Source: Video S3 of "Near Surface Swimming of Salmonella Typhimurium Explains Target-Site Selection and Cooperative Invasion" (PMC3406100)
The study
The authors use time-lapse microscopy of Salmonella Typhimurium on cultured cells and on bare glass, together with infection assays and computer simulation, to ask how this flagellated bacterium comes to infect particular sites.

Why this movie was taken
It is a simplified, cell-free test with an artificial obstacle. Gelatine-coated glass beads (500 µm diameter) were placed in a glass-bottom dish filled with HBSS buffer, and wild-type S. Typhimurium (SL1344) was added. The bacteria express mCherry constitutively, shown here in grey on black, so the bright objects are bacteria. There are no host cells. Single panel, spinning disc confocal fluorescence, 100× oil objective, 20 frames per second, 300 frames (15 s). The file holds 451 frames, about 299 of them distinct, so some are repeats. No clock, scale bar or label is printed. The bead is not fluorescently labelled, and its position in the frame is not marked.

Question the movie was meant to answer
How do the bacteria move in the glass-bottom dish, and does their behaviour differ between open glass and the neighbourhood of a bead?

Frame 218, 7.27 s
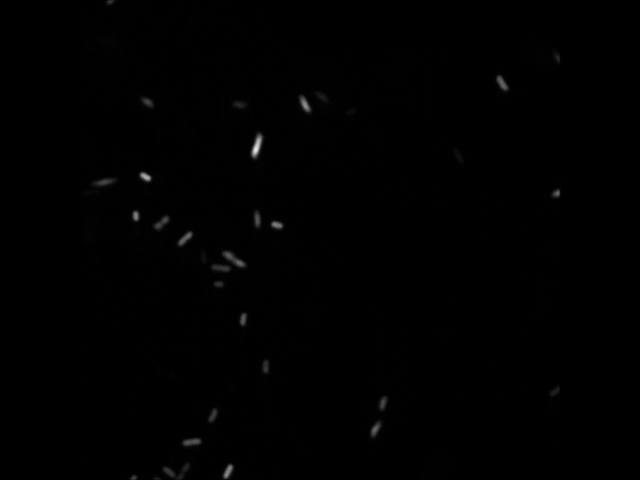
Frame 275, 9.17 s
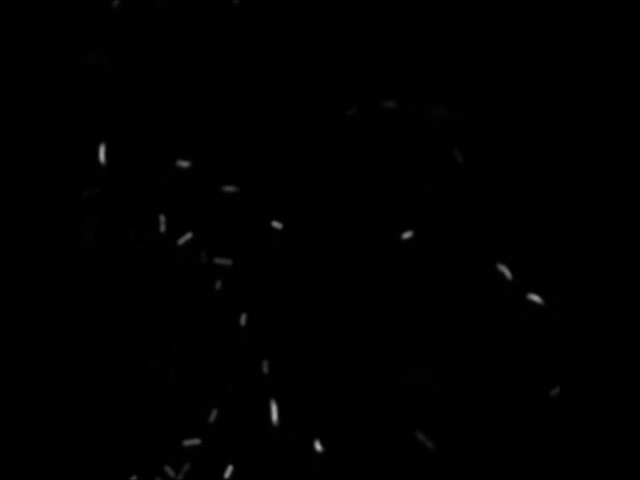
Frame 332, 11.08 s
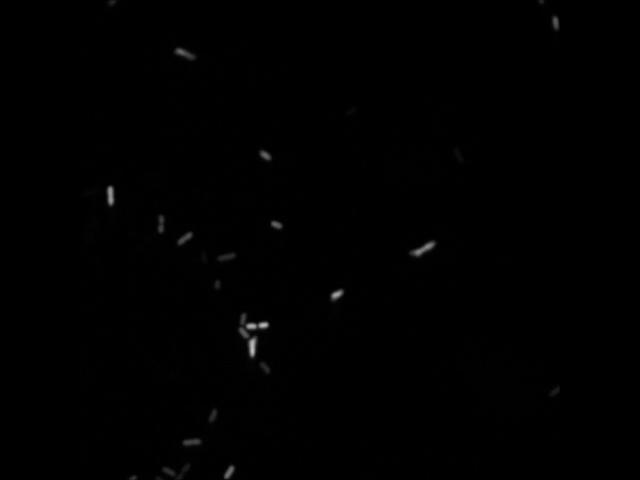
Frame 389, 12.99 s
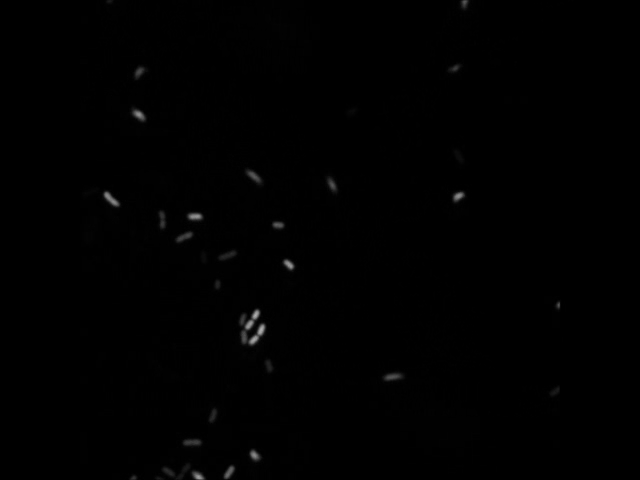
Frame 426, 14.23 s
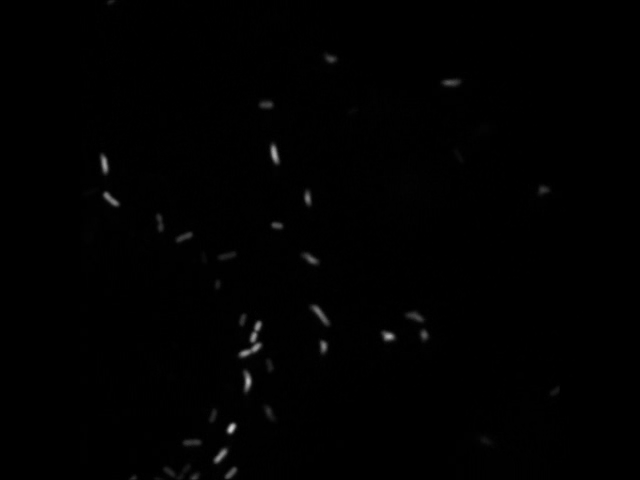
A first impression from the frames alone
Held bacteria rotate progressively before they escape. Seen: three stopped cells turn while their centres barely move, then leave. The descending swimmer rests at one tilt at 6.43-6.83 s, has swung to the opposite tilt by 7.27 s, is steeper at 7.70 s and is gone from that place by 8.14 s. The compact cell stands nearly upright to the arc until 7.27 s, then tilts and edges against its neighbour by 8.14-8.57 s, and has left by 8.97 s. The dim inner rod goes from one oblique angle (12.42 s), through vertical (12.86 s), to the opposite oblique angle (13.69 s), and is gone at 14.13 s. Established: swimmers leave surfaces when reorientation points their thrust away. Inference: dwell time in the wedge may be set by a slow, hindered rotation, by Brownian motion, motor switching or nudges, and not by detachment of an adhesive bond. This would make the trap an orientation gate.

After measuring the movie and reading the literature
Stalled Salmonella pivot before swimming off
Three Salmonella stalled near a glass bead did turn before swimming off, but in jerks and not steadily; of ten cells seen to leave, at least two hardly turned first, and five of twelve that stayed turned 65 degrees or more, so turning alone does not explain release.

Stated first: the test the idea needs, dwell times of tumble mutants beside beads, cannot be run on these files, and the reader's own refutation test came out partly against it. The reader saw three stopped Salmonella turn and then leave, and proposed that the bead wedge is an orientation gate.

The turning is real. Over 300 distinct frames, immobile cells held their angle to about 2 degrees, whereas all three named cells turned, by ranges of 93, 107 and 64 degrees. 'Progressively' holds in none of the three. The upper rod (A) waited 0.7 s, swung about 64 degrees in 0.4 s, paused, stepped and flicked away. The compact cell (B) tilted in steps and shifted about 21 px before swinging flat. The dim rod (C) turned back and forth, was jolted by a landing pair, and reached the opposite tilt only when already sliding off.

Five of 12 cells that stayed turned 65 degrees or more. Large turns are rare in pooled windows of equal length (1-8%), partly because some stayers are stuck, but in the freely pivoting stayer they are common (13-65%). I then listed ten departures near the bead. Six turned more than 40 degrees, one turned only as it moved off, two barely turned, and one could not be measured reliably. Seven of ten left with the long axis 75-88 degrees to the bead normal, the others at 45, 45 and about 5. Stayers rested at 71-79 degrees for seconds. A near-tangential heading may help release but is neither sufficient nor required, and several of these cells lie outside the fitted bead edge.

The most economical reading is that stalled motile cells pivot about a contact and leave when thrust finds a free path. What is seen is body angle; flagellar torque, thermal motion, collisions and a weak bond are not separated. One bacterium on a HeLa cell in Video S2 looks similar, by eye only.

The source paper reports that 45-70% of bacteria stopped at beads moved on. Its only figure of this experiment, Fig 4, is an overlay without time; Figs 1, 2 and 5 show stop durations, mutants and a simulation without body angle. On HeLa cells a cheY mutant behaved like its parent, which argues against motor switching being needed there. Trapped E. coli reorienting until escape is already published, as is pivoting about a pinned head. What is left as new is one more species and setting, and a small-sample tangential tendency.

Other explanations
1. Orientation gate (slow rotation to a characteristic release angle sets dwell): for, 7 of 10 releases lie at 75-88 deg and large net turns are rare in pooled stayer windows (0-9%). Against, three of ten leave outside that band, G was already tangential and did not turn, stayers sit at the same angle, A waits 0.7 s without turning. Swimmers beside a convex obstacle may simply travel tangentially. About 0.12.
2. Weak single-point adhesion, pivoting until the bond fails: for, centres nearly fixed while angles swing; the constricted stayer ranges over 118 deg for 15 s without leaving; beads are gelatine-coated. Against, stops are independent of type 1 fimbriae and TTSS-1 in the paper, but on HeLa cells, not beads. Untested here; about 0.17 as main cause.
3. Passive nudging by neighbours alone: fits part of C; no clear hit at exit for B or G. About 0.05.
4. Drift, noise or repeated frames: excluded by reference cells with about 2 deg SD. Under 0.02.

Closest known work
Nearest: PMC6502825 (passages opened): E. coli in porous media; 'When a cell is trapped, it constantly reorients its body until it is able to escape'. Same: reorientation of trapped cells, then exit. Differs: species, 3D gel pore, flagella labelled.
PMC7326100 (opened): jammed cheY E. coli rotate about a pinned head over roughly 0.5-0.9 s and swim off. Same pivot-then-leave; differs in swarm or thin film.
PMC5832702 (opened): Tetrahymena turn out of a wedge between plates by hydrodynamic torque; same geometry, different swimmer.
PMC12442700 (opened): residence of E. coli on flat surfaces falls with tumble bias.
PMC5082759, PMC5703839, PMC13188907: abstracts only.
Left as new: only the same behaviour in Salmonella beside a bead, and a small-sample tendency (7 of 10) to leave near-tangentially.

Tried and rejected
Rejected: drift or repeats; steady rotation (0 of 3); one release angle (5 to 88 deg over 10 leavers); rotation specific to leavers (5 of 12 stayers turn 65 deg or more; D and G barely turn). Failed measurements: automatic angle for D in a check (swap), for E (32 against 101 deg between), weak for near-round H and S, and the DIC axis in S2 (relief flips it). Bead-edge fit has about 8 px mean residual, so angles to the normal are approximate; A, D, G, J and S lie 31-39 px outside the fitted edge and may not be in the wedge. Not run: cheY/cheZ mutants at beads, flagellar imaging, other bead movies (none available).

